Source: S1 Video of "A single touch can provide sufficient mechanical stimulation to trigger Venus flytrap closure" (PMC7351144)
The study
The authors deflect single sensory hairs of intact, living Venus flytraps (Dionaea muscipula) with a microrobotic force sensor, controlling amplitude and velocity, and record force, electrical signals and the trap's response. They compare these with an electromechanical model.

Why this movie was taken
It is an example of the double-deflection experiments: two fast back-and-forth deflections of one hair, about 1 s apart by protocol. Left: colour microscope view inside a trap (no fluorescent marker), with the sensory hairs, the force probe and metal levers, which hold the lobes apart and carry an electrode; the reference electrode is in the soil. By the printed axes, x, the probe's direction of motion, points into the image. Right: plots of probe position (µm), force on the probe (µN) and voltage (V, used to detect action potentials) against time, axis 0-5 s. The plots are absent in the last frame. Scale bar 2 mm; the label "0.5 x" probably means half-speed playback. Frame interval not stated.

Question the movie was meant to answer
How do the measured voltage and the trap respond to two fast deflections of one sensory hair?

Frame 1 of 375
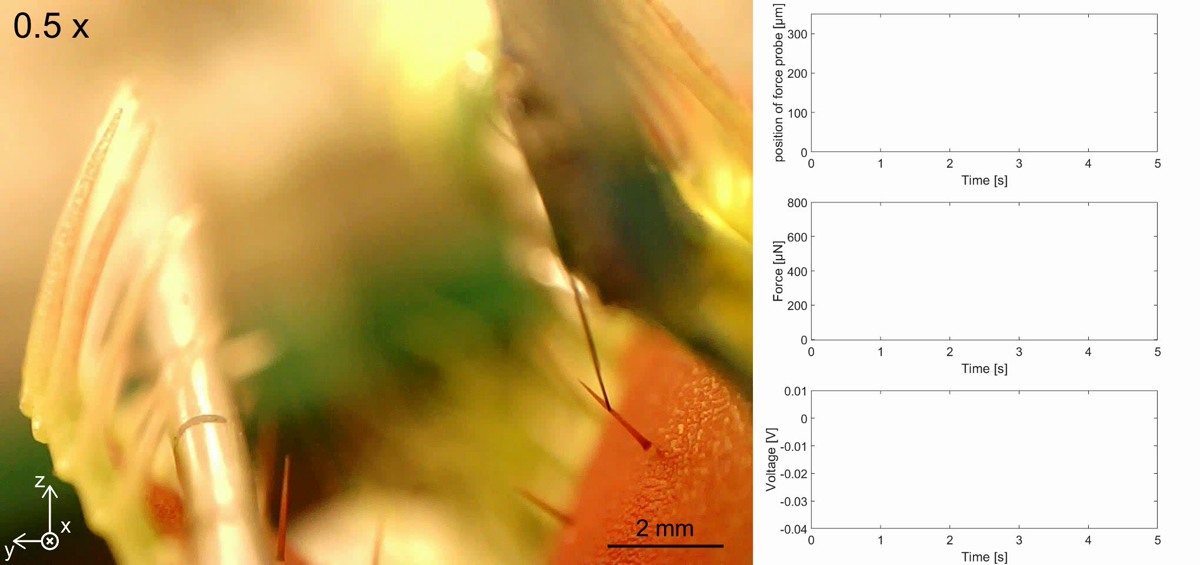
The trap is a bilobed leaf, open and apparently at rest. One lobe shows its inner face, pigmented (probably by anthocyanin) and studded with small bumps that are probably digestive glands; marginal teeth fringe the opposite side. Several sensory hairs stand upright from the inner surfaces, and the thin force probe reaches one of them partway along its stiff shaft, or nearly so. The hair looks straight, so any preload must be small.

From other work, the shaft acts as a lever that concentrates bending at a notch near the base, where sensory cells are stretched. Mechanosensitive channels probably open there, producing a receptor potential. If this passes threshold, an action potential fires, involving calcium entry, anion efflux and then potassium efflux, and spreads across the lobes. One action potential normally leaves the trap open. A second within about 30 s usually triggers closure, probably because cytosolic calcium from the first has not fully decayed. The lobes then flip curvature, driven by water movement and stored elastic stress.

The experiment asks whether each of two fast deflections evokes an action potential, and whether the pair triggers closure. The plots are still empty, so electrical rest cannot be confirmed. The levers holding the lobes may also limit the visible movement.

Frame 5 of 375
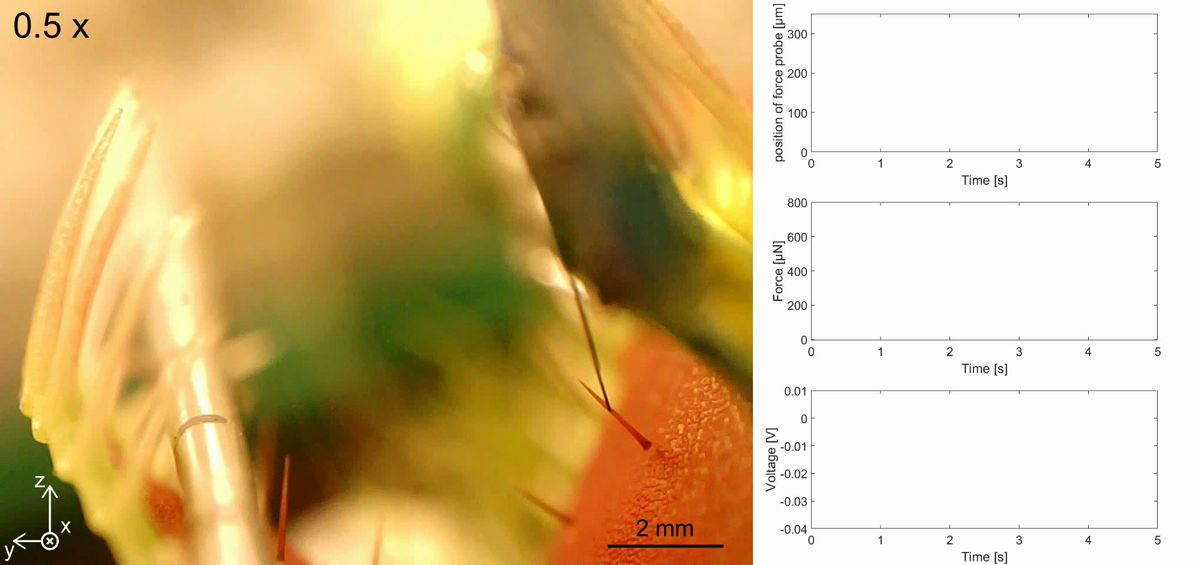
The trap is still unstimulated as far as the movie shows: no position, force or voltage trace has begun, and the probed hair is straight where the probe meets it. The camera picture has not yet been refreshed since the start, however, so the unchanged hair, lobes and marginal teeth do not yet show that the trap is holding still. Because the probe moves along the line of sight, a small deflection would also be hard to see in the image alone, and the position trace will be the better guide to when stimulation starts.

The open posture itself shows that mounting the levers and placing the probe have not closed the trap. It does not show that the trap is electrically naive. An action potential fired during set-up would leave the lobes open while probably leaving some calcium behind, and nothing here can rule that out.

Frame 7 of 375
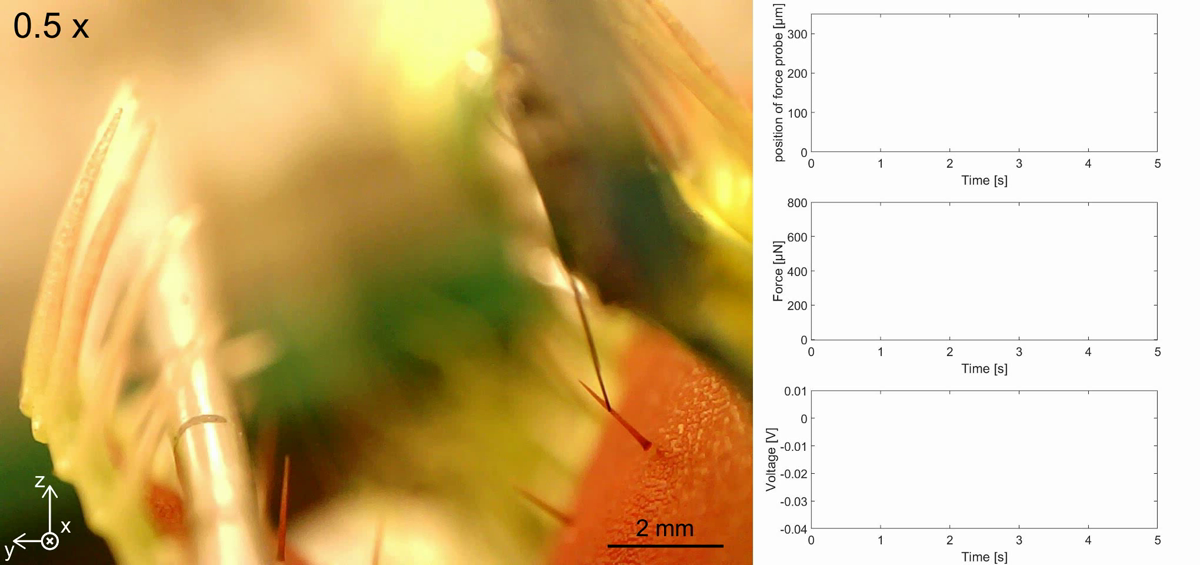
The trap is at rest: over about an eighth of a second the probed hair keeps its angle and straight shaft, its unprobed neighbours stand as before, the lobes and marginal teeth hold their positions, and none of the three traces has started. The hair base is therefore under no visible new bending, and its sensory cells have probably received no fresh stretch that would open mechanosensitive channels.

This gives a first, very short mechanical baseline. It shows no sign of a closure left over from set-up, but without a voltage trace it says nothing about whether the trap's cells are electrically quiet or still carry calcium from an earlier action potential.

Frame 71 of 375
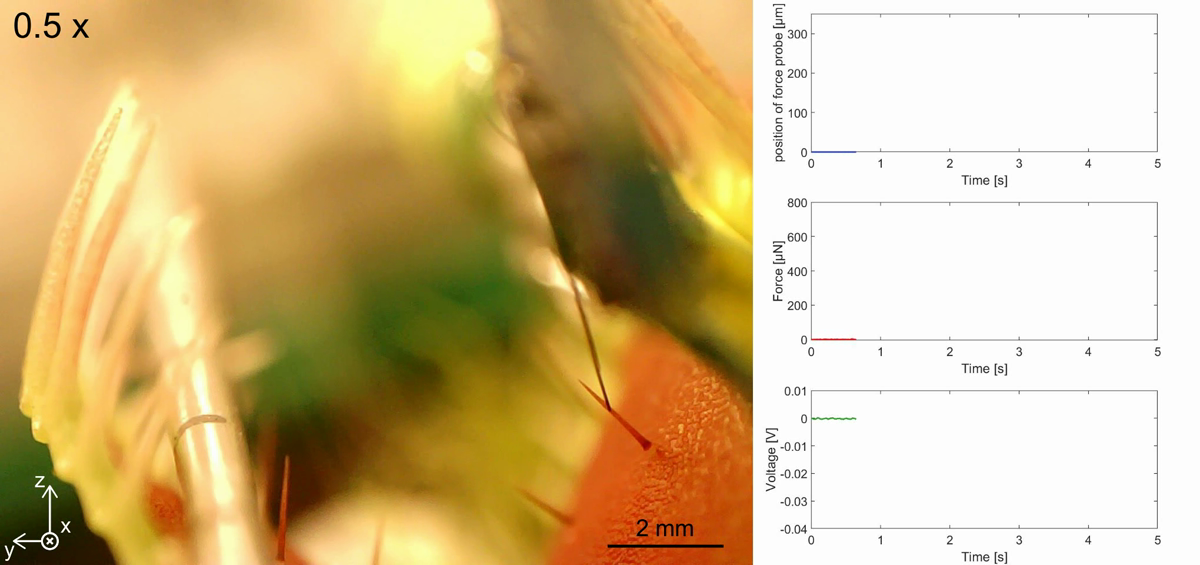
The trap is now shown to be electrically quiet as well as still. Over about the first 0.6 s of recording, the voltage stays near 0 V with only a tiny ripple, probably recording noise, so no action potential is crossing the tissue under the electrode. The probe position remains at 0 µm and the force near 0 µN, while the hair and lobes keep their posture. The sensory cells at the hair base are therefore probably not being stretched enough to start signalling, although a force reading zeroed after contact could hide a small constant preload.

The zero voltage is a baseline relative to the soil electrode, not the cells' membrane potential. In other work, plant cells at rest sit well below zero inside, held there largely by proton pumping, and that gradient powers the action potential. This baseline means a later voltage swing can be timed against the probe's movement, but it still cannot exclude calcium left by an earlier action potential.

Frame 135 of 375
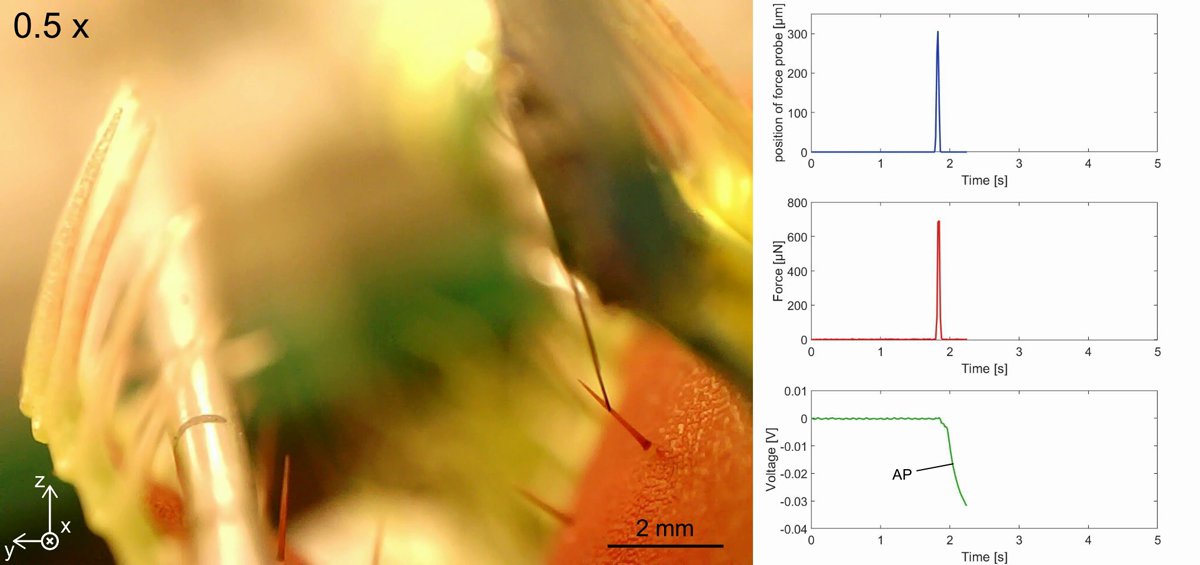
The trap has fired its first action potential. At about 1.8 s the probe pushed the hair roughly 300 µm and returned within about 0.1 s, with force peaking near 690 µN, so the sensory cells at the hair base were probably stretched hard and briefly. The force is back near zero and the hair stands as before, suggesting a largely elastic recoil.

The voltage starts down around the end of the deflection, slips to a few millivolts below zero, then plunges past −30 mV by about 2.25 s and is still falling. Because the fall continues long after the push has ended, it is a self-sustaining response. The negative sign fits depolarising cells drawing in calcium and releasing anions, which leaves the surface outside them negative. The shallow first step could be a receptor potential or the approaching front of the action potential.

The lobes remain open, as expected after one action potential, although closure may simply be lagging and the levers would restrain it.

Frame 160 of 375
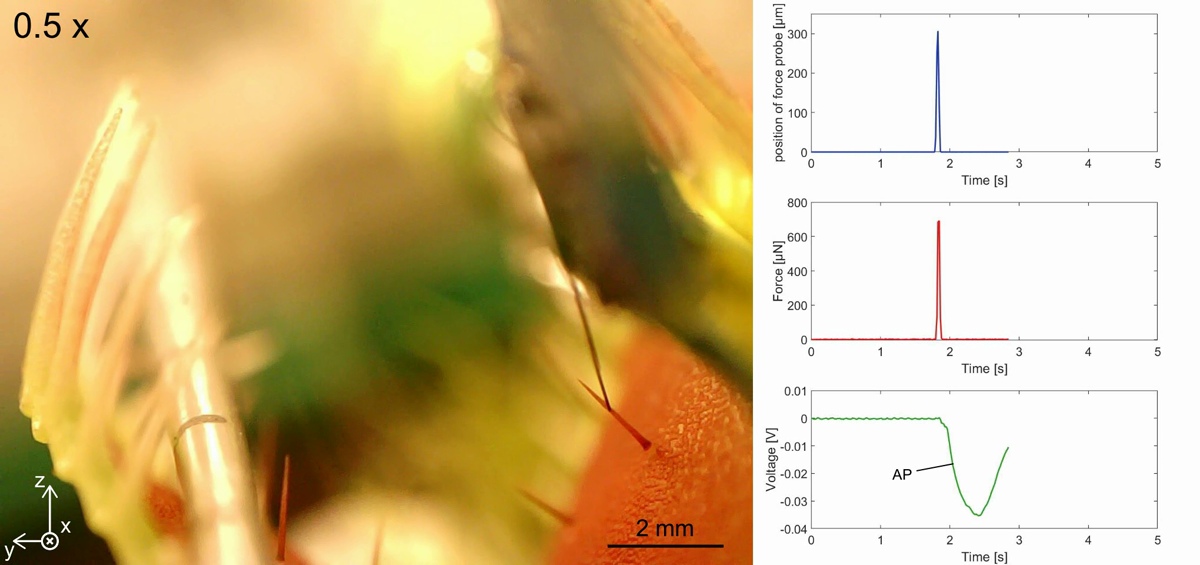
The trap's cells are now repolarising from the first action potential. The voltage bottoms out near −35 mV at about 2.4 s, then climbs to roughly −11 mV by 2.85 s, with no further probe movement or force. The turnaround is therefore the tissue's own recovery. Probably the calcium and anion channels are closing while potassium leaves through depolarisation-activated channels, with proton pumps helping to restore the resting gradient. The recovery takes about as long as the main fall, and both far outlast the 0.1 s push.

The lobes and marginal teeth hold their positions, so about 1 s after stimulation there is still no visible closure, in line with one action potential being insufficient, though the levers could hide a weak movement. Cytosolic calcium, from other work, outlasts the electrical signal, so the trap probably keeps a memory of this touch. The second push, due about now, would reach cells not yet fully recovered, and possibly still partly refractory.

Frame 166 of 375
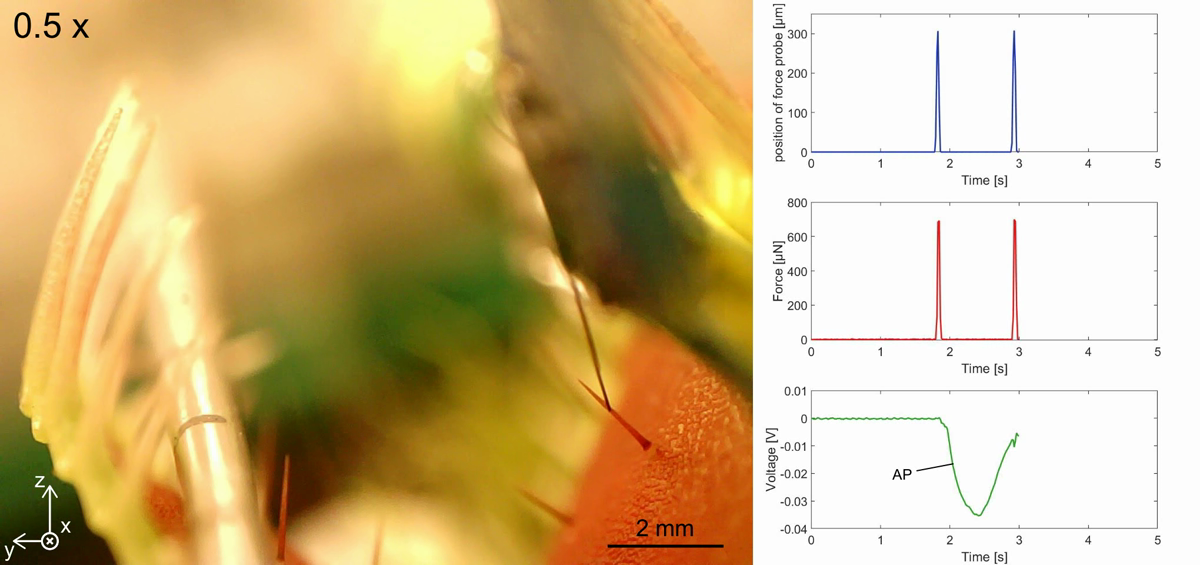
The probed hair has now been pushed a second time, about 1.1 s after the first, while the trap's cells were still repolarising. At about 2.93 s the probe again travelled roughly 300 µm and returned, and the force peaked near 700 µN, almost matching the first push. The hair has therefore kept its stiffness, and its sensory cells were probably stretched about as hard as before.

The voltage was back to about −8 mV when it dipped by 2–3 mV during the push, then resumed its rise to about −6 mV. This notch is far too small and brief to be an action potential. It may be a receptor potential, though movement of the tissue against the electrode could also cause it.

No second action potential is visible yet, but after the first push the steep fall took about 0.1 s to begin, so failure cannot be concluded. The lobes remain open.

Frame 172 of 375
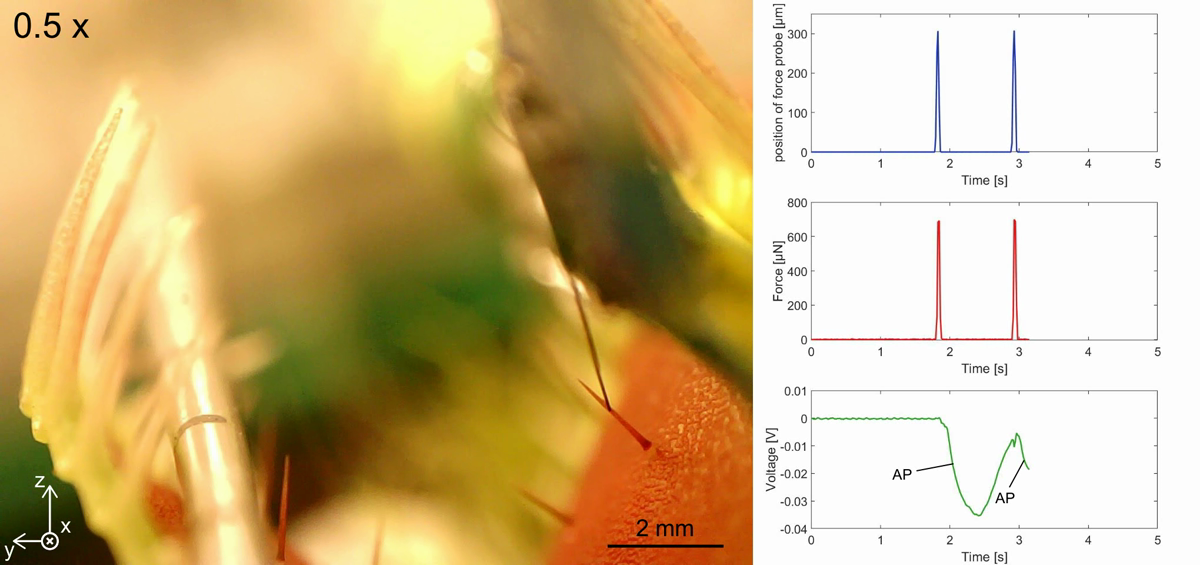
The trap's cells have fired again: the second push has evoked a second action potential, so the tissue was not absolutely refractory about 1.1 s after the first push. The voltage stops recovering near −6 mV at about 3.0 s, then reverses and falls to about −18 mV by 3.15 s. Force and probe position are back at zero, so this is again a self-sustaining response rather than electrode movement.

The downturn begins within about 0.1 s of the push, no later than the first steep fall, but it looks somewhat less steep. Some calcium and anion channels may still be inactivated, or the cells may be starting from an incompletely restored gradient. The peak is not yet visible, so the amplitudes cannot be compared.

Calcium entry from this spike is probably adding to what remains from the first, which could carry the trap past its closure threshold. The lobes and marginal teeth have not visibly moved, but only about 0.2 s has passed since the push.

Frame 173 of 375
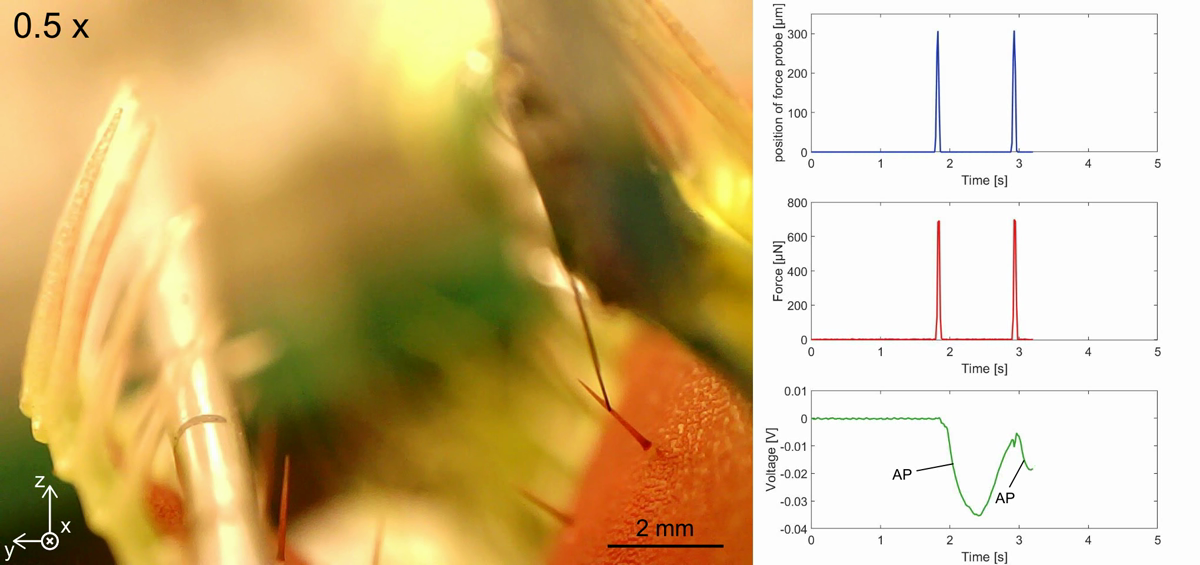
The trap's second action potential has stopped deepening, at least for now: the voltage levels off near −18 mV between about 3.15 and 3.2 s, with no further force or probe movement. Inward and outward currents are probably close to balance beneath the electrode, with potassium efflux offsetting the remaining calcium entry and anion efflux.

If this is the peak, the second spike is only about 12 mV deep from its starting level, against about 35 mV for the first, and its fall is much shorter. That would fit partly refractory cells, with some channels still inactivated and ion gradients not fully restored. It could also be a brief pause before a further fall, or the start of tissue movement altering electrode contact, which the next part of the trace should help to separate.

Only the traces are new here. The camera picture is the one already seen, so it cannot show whether the lobes have started to move.

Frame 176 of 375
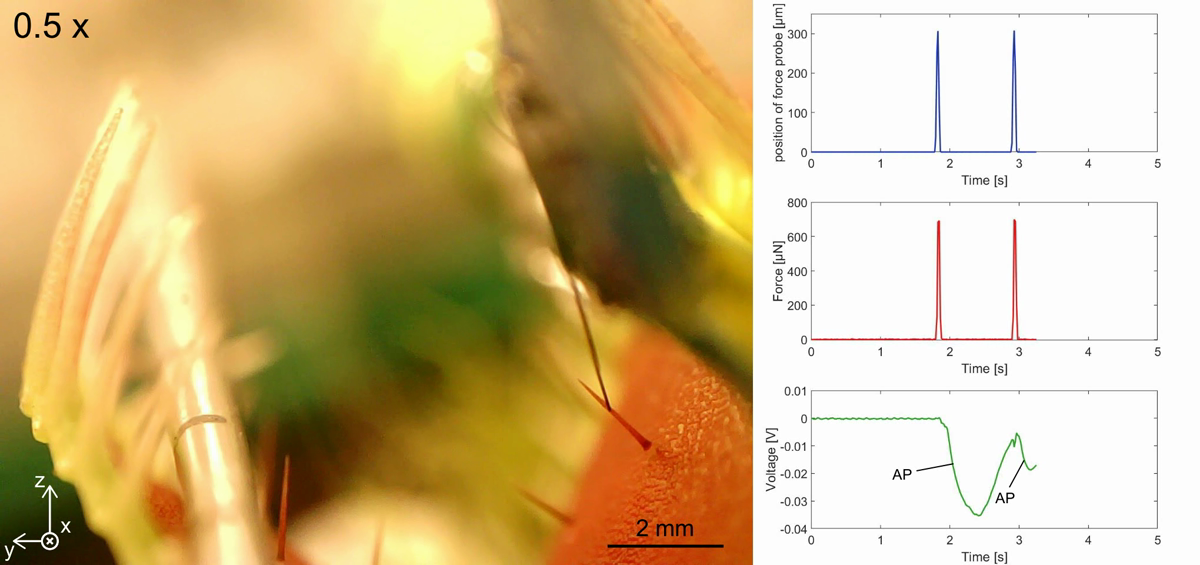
The second action potential has probably passed its negative peak: the voltage bottoms out near −18 to −19 mV at about 3.2 s and then rises by 1–2 mV by 3.25 s, with force and probe position still at zero. This weakens the idea of a pause before a further fall, although so small a rise could still reverse or reflect slight tissue movement at the electrode. Potassium efflux is probably beginning to outweigh the remaining calcium entry and anion efflux.

If this is the peak, the second fall lasted only about 0.2 s, against roughly 0.5 s for the first, and went about half as far below baseline. That is consistent with tissue still partly refractory. The smaller voltage does not show that less calcium entered, because a surface electrode reports summed currents from many cells.

The lobes, marginal teeth and hairs still hold their positions about 0.3 s after the second push, so closure has not visibly begun.

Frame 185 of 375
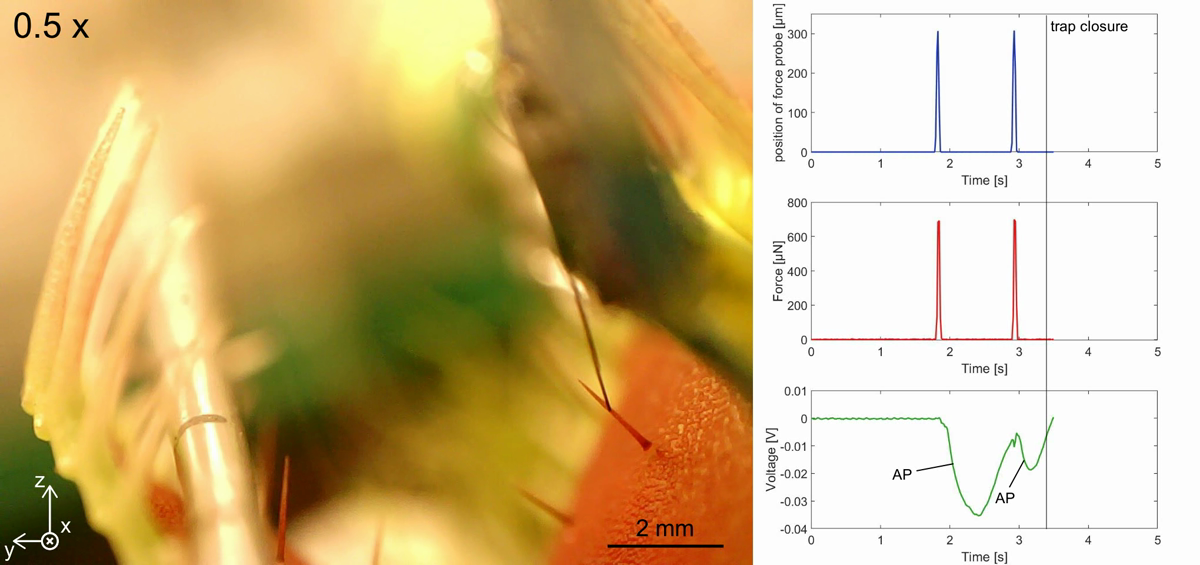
The trap has started to close, about 0.5 s after the second push, while its cells were still repolarising from the second action potential. The margin and tooth tips of the unprobed lobe have moved inward by about 0.05 mm in the picture that coincides with the authors' closure mark near 3.4 s. Margin and tips have moved by about the same distance, so the lobe itself is moving rather than the teeth bending. The probed lobe, the hairs and the lever have not measurably moved yet, so the lever is not yet being pushed along.

The voltage climbs from about −17 mV to its baseline near 0 V by 3.5 s, confirming −18 to −19 mV as the second spike's peak. This recovery is at least as fast as the first, so potassium efflux and pumping still seem effective, though tissue movement at the electrode could contribute. Two spikes about 1 s apart fit the calcium-memory idea: calcium left from the first probably added to that from the second and crossed threshold, even though the second voltage swing was smaller. Calcium itself is not measured here.

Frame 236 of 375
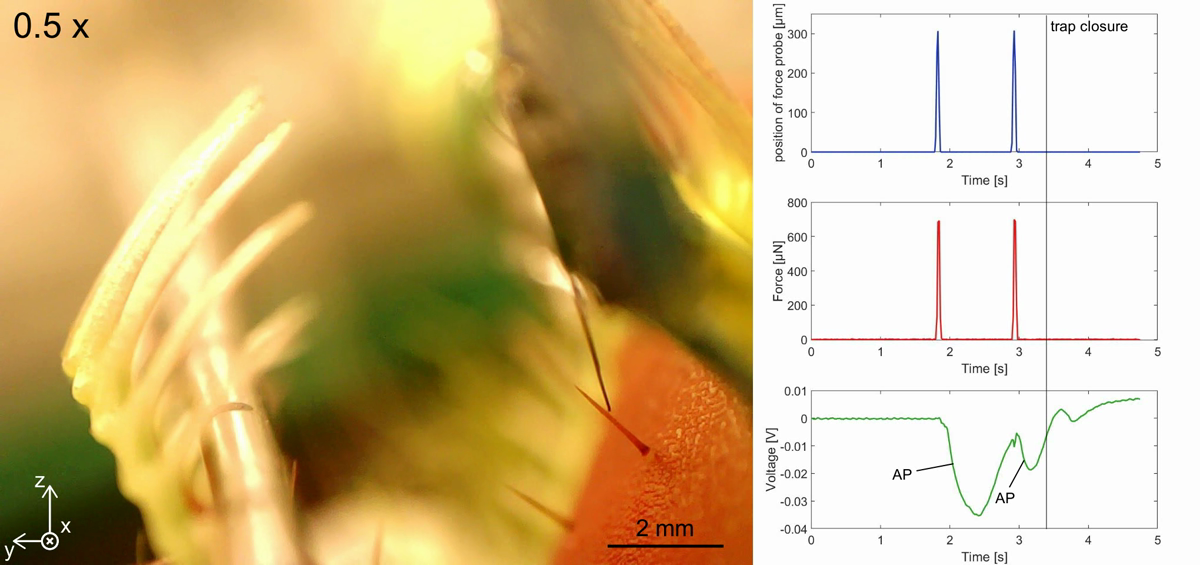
The unprobed lobe has swung inward fast and is now slowing. Between about 3.4 and 4.7 s its tooth tips travel roughly 2.1 mm and their bases about 0.9 mm, inward and upward, so the lobe is turning and bending and carries the teeth with it. The tips peak at about 3 mm/s near 3.9 s and still move at about 0.6 mm/s now. From other work, turgor changes start the movement, stored elastic energy speeds it up, and slow water flow through the tissue damps its end (PMC4902084). The lobe pushed its lever along by about 0.5 mm, almost all between 3.5 and 3.9 s, and it slows as the lever comes nearly to rest, so the restraint probably helps to prevent a full snap.

The probed lobe moves too, but only by about 0.1 mm in this view. It carries the hair base with it, so the shaft begins to draw clear of the probe tip without bending; the force stays at zero and no third push occurs.

The voltage rises to about +3 mV near 3.6 s, dips to −1 mV near 3.8 s, then climbs toward +7 mV. The rise and dip coincide with the lever's fastest movement, so electrode displacement is likely for them. The later climb comes when the lever has almost stopped, and could be the hyperpolarising overshoot known from these spikes, which depends on proton pumping (PMC8857258). Neither looks like another action potential.

